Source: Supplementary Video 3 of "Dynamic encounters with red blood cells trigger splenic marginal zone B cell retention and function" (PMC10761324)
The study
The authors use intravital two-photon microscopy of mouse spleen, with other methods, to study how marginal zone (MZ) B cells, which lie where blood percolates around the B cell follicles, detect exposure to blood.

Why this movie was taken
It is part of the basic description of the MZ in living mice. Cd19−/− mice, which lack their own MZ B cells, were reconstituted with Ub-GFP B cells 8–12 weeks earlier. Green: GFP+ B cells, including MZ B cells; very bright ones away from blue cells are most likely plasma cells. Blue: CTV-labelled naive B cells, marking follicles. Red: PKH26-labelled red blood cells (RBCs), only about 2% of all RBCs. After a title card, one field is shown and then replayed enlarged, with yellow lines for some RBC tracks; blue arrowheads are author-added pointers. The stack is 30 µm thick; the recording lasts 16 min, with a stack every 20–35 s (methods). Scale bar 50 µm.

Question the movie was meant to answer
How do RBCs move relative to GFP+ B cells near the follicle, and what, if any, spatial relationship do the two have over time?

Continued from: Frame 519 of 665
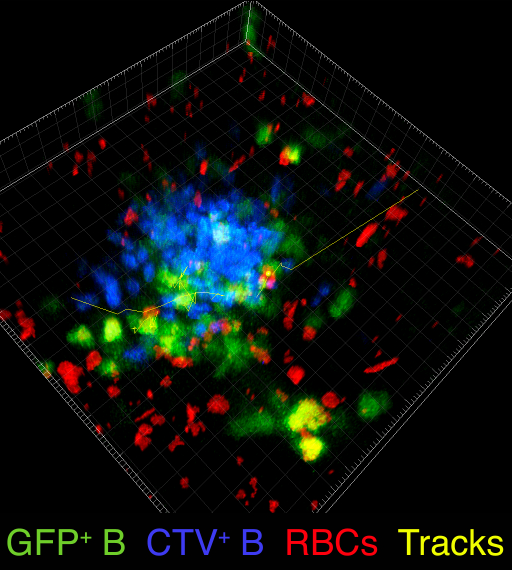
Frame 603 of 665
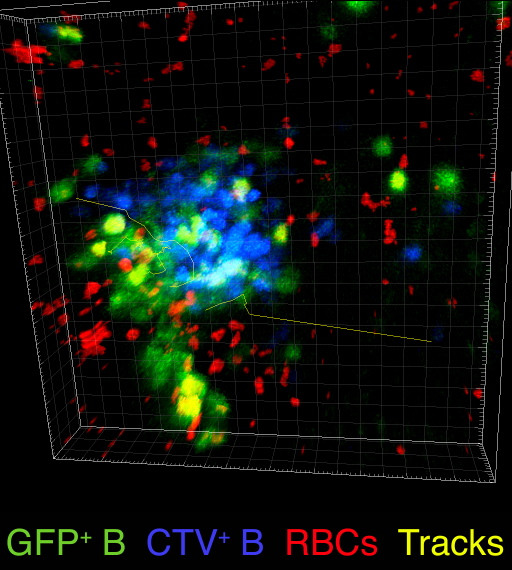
The newly tracked RBC creeps outward along the follicle border and then leaves, which supports slow retention followed by release. It stays where GFP+ and CTV+ cells meet, moves by short steps to the bend, and at frame 591 sits just past it, still on a distinct RBC. One stack later, at frame 593, its marker is at the far end of the long segment, again on RBC signal, and by frame 595 it is gone. That is roughly 140 µm in about 20 s, or 7 µm/s, after about 2 min among the follicle-edge cells. It fits an RBC squeezing through narrow gaps, or loosely tethered, until an open blood channel takes it. The link is the authors': other RBCs lay close to the far end, and an RBC in flow looks like its neighbours, so a switch remains possible.

As it reaches the bend, many more RBCs appear among the GFP+ B cells. RBC signal stays plentiful there over most of the next eight stacks, with its cells changing, and thins at the last view. Blood supply to this side of the MZ therefore probably rose for a couple of minutes rather than as a single pulse, and few of these RBCs are held. RBC signal over the bright GFP+ cell by the short outer track persists through most of the turn, so some retention continues.

At the last view the follicle looks looser and new GFP+ cells appear outside it, so a depth shift may have contributed.

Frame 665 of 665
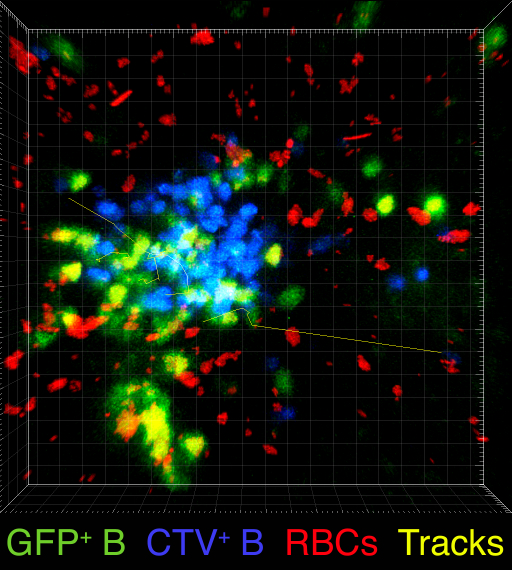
Blood keeps percolating past B cells that largely hold their place, and repeated RBC encounters, mostly brief, now look like the general pattern. Over about a dozen stacks, or nearly 4 min, successive sets of RBCs appear among and just outside the GFP+ cells, then are mostly replaced. In the last set several border the outer GFP+ zone. The cells then stop advancing while the view tilts, so this final row cannot be counted as retained. No tracked RBC remains marked. Sharper GFP+ and CTV+ cells suggest some depth drift.

Taken together, some RBCs linger near MZ B cells for minutes, move in steps and then leave, one of them apparently in a single fast step, while most pass quickly. RBCs also border bright GFP+ cells outside, and over 20 s a similar minority stays put inside and outside the GFP+ zone, so neither proximity nor lingering is unique to the MZ. Narrow gaps or weak adhesion could slow them. Other work on splenic dendritic cells shows that CD55 on RBCs engages CD97 in a force-dependent way under shear [PMC13565010]; MZ B cells might use similar tugging to register blood exposure, but this movie shows neither binding nor force.

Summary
Blood percolates through the open spaces of the marginal zone, while GFP+ B cells, including MZ B cells, hold their place around the CTV-labelled follicle. PKH26-labelled RBCs turn over far faster than the B cells shift: over 40 s the GFP and CTV patterns stay about 90% correlated, the RBC pattern under 40%. The enlarged replay shows the same 16 min from the start, one stack every 20 s, at an uneven pace.

From frame 67 two tracked RBCs linger among GFP+ cells while most other RBCs are replaced. By frame 147 a third has probably entered quickly along the follicle border, by about 40 µm in one stack; it then slows and advances in steps. The first and third are followed until frame 433, for about 4.7 and 4 min, and are gone at 435. An untracked RBC marked by an arrowhead stays beside one bright GFP+ cell for about 3 min (frames 227 to 433). Another tracked RBC creeps outward along the border from frame 467, then appears about 140 µm away in one step at frame 593. New RBC sets keep arriving and leaving until the cells stop advancing near frame 627.

Narrow gaps, slow local flow or weak adhesion could each explain the lingering. Depth drift, RBC crowding and possible track switches leave individual paths and losses uncertain.

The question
This movie answers partly. RBCs near the follicle move unevenly: some stay close to GFP+ B cells for minutes, shift by about a cell width or two per stack, sometimes reverse, and then disappear, probably carried off, while most are replaced within about a stack. The relationship is therefore repeated, mostly transient proximity, with a minority of longer stays. Frames 105–107, 147, 187, 227 and 251–267 show the movement best, frames 227–433 the longest single apposition, and frames 435 and 591–595 the losses.

Tilted views make chance overlap less likely but do not prove contact. Lingering is not clearly special to this zone: over single 20 s steps about a quarter of the RBC signals in the GFP+ zone and a fifth of those outside can be found again within about 5 µm, against 2–3% by chance. RBCs over bright GFP+ cells are harder to score, the authors chose the tracks, and cells in fast flow are under-sampled, so neither the frequency of retention nor a specific role for MZ B cells is established.

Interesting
First, the follicle-side RBC appears to reverse direction (frames 187, 227). This could mean jostling in tight gaps or a loose tether that flow pulls on. I have low to moderate confidence, because a neighbouring RBC may have been substituted. Faster imaging of co-transferred wild-type and CD55-deficient RBCs, in different labels, would separate tethering from obstruction.

Second, one RBC increasingly overlaps CTV+ cells (frame 267), and another does so by frame 351. Blood may reach into the follicle edge, where B cells could meet it directly, but passage above or below is equally plausible. Confidence is low. Thinner optical sections with a stromal or sinus-lining label would test this.

Third, one RBC seems to go from creeping at the follicle edge to about 7 µm/s in one step (frames 591–593). A B cell holding such a cell at release would feel a sudden pull from flow. Confidence is low to moderate, since other RBCs lie near the far end and the link could be wrong. Imaging at several stacks per second, with sparser RBC label, would test it.

